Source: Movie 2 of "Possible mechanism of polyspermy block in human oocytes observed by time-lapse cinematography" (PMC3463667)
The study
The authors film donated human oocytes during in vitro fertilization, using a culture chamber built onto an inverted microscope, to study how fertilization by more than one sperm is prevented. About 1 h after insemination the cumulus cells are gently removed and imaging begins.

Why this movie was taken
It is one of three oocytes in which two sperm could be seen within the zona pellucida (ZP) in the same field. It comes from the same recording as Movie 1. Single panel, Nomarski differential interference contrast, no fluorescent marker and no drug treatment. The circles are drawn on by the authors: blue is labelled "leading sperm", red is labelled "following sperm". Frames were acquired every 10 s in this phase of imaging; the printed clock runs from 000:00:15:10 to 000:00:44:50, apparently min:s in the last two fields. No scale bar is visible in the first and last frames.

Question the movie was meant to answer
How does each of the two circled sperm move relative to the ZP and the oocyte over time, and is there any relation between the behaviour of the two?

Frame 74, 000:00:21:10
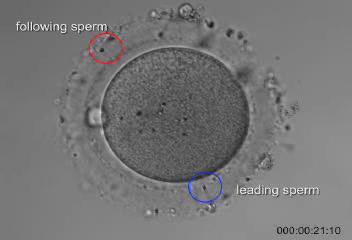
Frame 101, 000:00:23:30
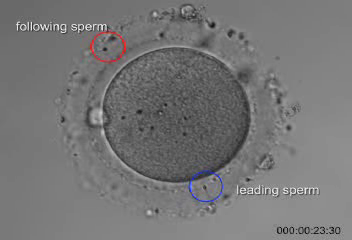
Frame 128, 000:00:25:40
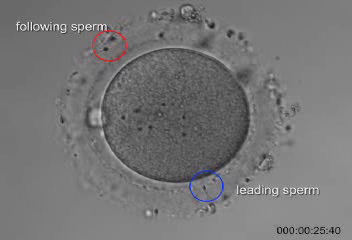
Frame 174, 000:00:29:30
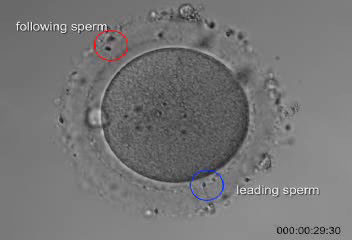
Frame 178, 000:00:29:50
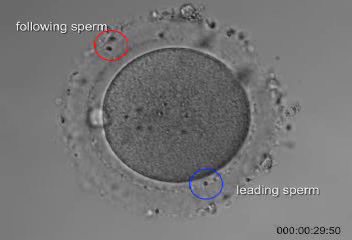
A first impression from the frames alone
A zone of coarse granularity travels around the egg and is already moving before the leading sperm reaches the oolemma. Seen: the coarse texture is strongest near the follower at about 20 to 23 min, beside the polar body at about 26 to 33 min, and on the leader's side from about 36 min. The notes report that Movie 1 shows the circuit repeating about every 38 min at a similar speed before and after attachment. Established: circular waves of granulation with periods of tens of minutes were described in human oocytes after ICSI (Payne et al. 1997, Human Reproduction), so the wave itself is probably not new. What is unusual here is that it runs before the visible fertilizing sperm arrives. Inference: either the wave is an intrinsic rhythm of the metaphase II egg (cortical actomyosin, streaming or organelle clustering) that needs no sperm, or an unseen sperm outside the focal plane had already activated this egg, which would change the meaning of 'leading sperm'. The follower's steady progress until 31:50 argues mildly against the second reading.

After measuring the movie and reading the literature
Egg's internal wave circles before sperm arrive
In two of three human eggs filmed during in vitro fertilization, a patch of coarse-looking cytoplasm circles the egg's edge about every 40 minutes and is already moving before the visible sperm reaches the egg surface; whether it needs any sperm at all was not tested.

What is untested comes first: no uninseminated eggs were filmed, so whether this wave needs sperm cannot be decided here. What is seen is clear. A human egg waiting for its sperm has a patch of coarse cytoplasm travelling round its rim. In the main movie the crest lies at the top at 20-24 min, passes the follower's side at about 27-28 min and the first polar body at about 30-32 min, and reaches the leader's side by about 38 min. The leader touches the oolemma at about 31 min, so the crest was moving well before.

Movie 1 shows the same egg from the start of filming: two laps in 84.5 min, autocorrelation peak at 37.5 min, directional power about nine times the largest of 500 shuffles. Laps straddling attachment take on average 36.3 or 38.6 min depending on sector, and laps after it 38.3. The crest speeds up just after attachment, but it does so at the same place one lap later, with no attachment. In this one oocyte, contact causes no visible reset.

The zona shows no travelling change, and central granules orbit near the same period, leaning towards the crest, so focus alone does not explain it; slight wobble of the egg is not excluded.

A second oocyte (Movie 4) shows a band travelling the opposite way, returning after 38-44 min and moving before attachment, though unevenly. The third (Movie 3) shows no clear wave, and its film is shorter than one lap. The count is 2 of 3 oocytes.

I favour an endogenous rhythm of the metaphase II egg, at about 55%. In oocyte 1 a single fertilization-cone-like bulge near the leader's entry point, a second polar body about 86-98 min after attachment and two pronuclei speak against a hidden second sperm. Activation by handling, ageing or zona-bound sperm remains possible. The mechanism was not tested.

The paper's text and the three figures showing this experiment do not mention the wave. The wave itself is not new: Payne and colleagues (1997, recalled, not opened) described circular granulation waves after ICSI, and Swann and colleagues, which I opened, saw a moving granular crescent in failed-to-fertilize oocytes injected with PLC-zeta. What I did not find in print is its timing before sperm-egg contact and its continuity through contact. It is a new case of a known kind, and uninseminated sibling eggs would decide whether sperm are needed.

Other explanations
1. Pre-activation by an unseen sperm, handling at cumulus removal, or in vitro ageing (about 25%). For: the published cases are in injected/activated oocytes; sperm outside the focal plane cannot be seen; handling was common to all. Against: one cone near the leader and two pronuclei in oocyte 1; two oocytes would both need a hidden trigger. Polar body timing does not discriminate well.
2. Zona-bound sperm or soluble factor starts it before fusion (about 15%). For: every egg filmed had sperm in the zona. Against: only that contact itself made no visible reset in oocyte 1; otherwise untested.
3. Focus drift, tilt or rolling (under 5%). Against: static zona and polar body, two laps, internal orbit. For: the oolemma edge wobbles (0.69 px s.d., corr 0.26-0.37 with texture), mostly slow drift, so a small whole-egg component is not excluded; zona control only in Movie 1.
4. Compression or repeated-frame artefact (under 1%): same pattern in two differently sampled encodings (Movies 1 and 2).
5. Calcium-linked spasms of an activated egg (low): reported movements last tens of seconds with spikes every 10-30 min (PMC3334266), unlike one continuously travelling crest; calcium was not imaged here.

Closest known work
PMC3334266 (Swann et al. 2012, opened) is the nearest opened paper: human oocytes that failed to fertilize after ICSI, then injected with PLC-zeta; in some records 'a granular region moving around the cytoplasm and forming a thick granular crescent beneath the cell membrane'; it also cites slow (~30 min) movements in zygotes 'not related directly to activation events'. Same: moving peripheral granular crescent in human eggs, similar time scale. Differs: aged, injected, activated eggs; no period, direction or continuity across sperm contact. Its seven unfertilized follicle-reduction eggs showed no calcium-linked spasms (crescent not discussed for them). Left as new: timing before oolemma contact (2 of 3 oocytes), continuity through contact (1 of 1 testable), both directions of travel (1 each).
Payne et al. 1997, Human Reproduction (NOT opened; from memory and first reader): circular waves of granulation after ICSI, periods about 20-53 min. Probably the same phenomenon, after sperm injection.
Ajduk et al. 2011 (not opened): fast actomyosin contractions after sperm entry in mouse; different time scale.
PMC6264906 (abstract only): starfish oocyte flows set by surface contraction waves.
PMC13336390 (keyword passages only): oocyte mechanics review; no circulating pre-fertilization wave in those passages.

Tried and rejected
Focus/tilt: zona control flat in Movie 1; not run in Movie 4. Cortical contraction wave: edge-radius kymograph dominated by slow drift, weak correlation, no claim. Bulk rotation: sector vectors noisy, mean ccw ~0.05 px/min, no claim. Phase reset: not found by fixed-angle intervals, although window fits vary from 34 to 50 min per lap because the crest lingers at top and bottom; part of the lingering may come from DIC shear direction. Movie 3: trace of 0.012, inconclusive. 2-min phase of Movie 1: polar body and cone contaminate the ring, so stop time uncertain. Searches for pre-fertilization waves gave nothing closer than PMC3334266; only open papers are covered.

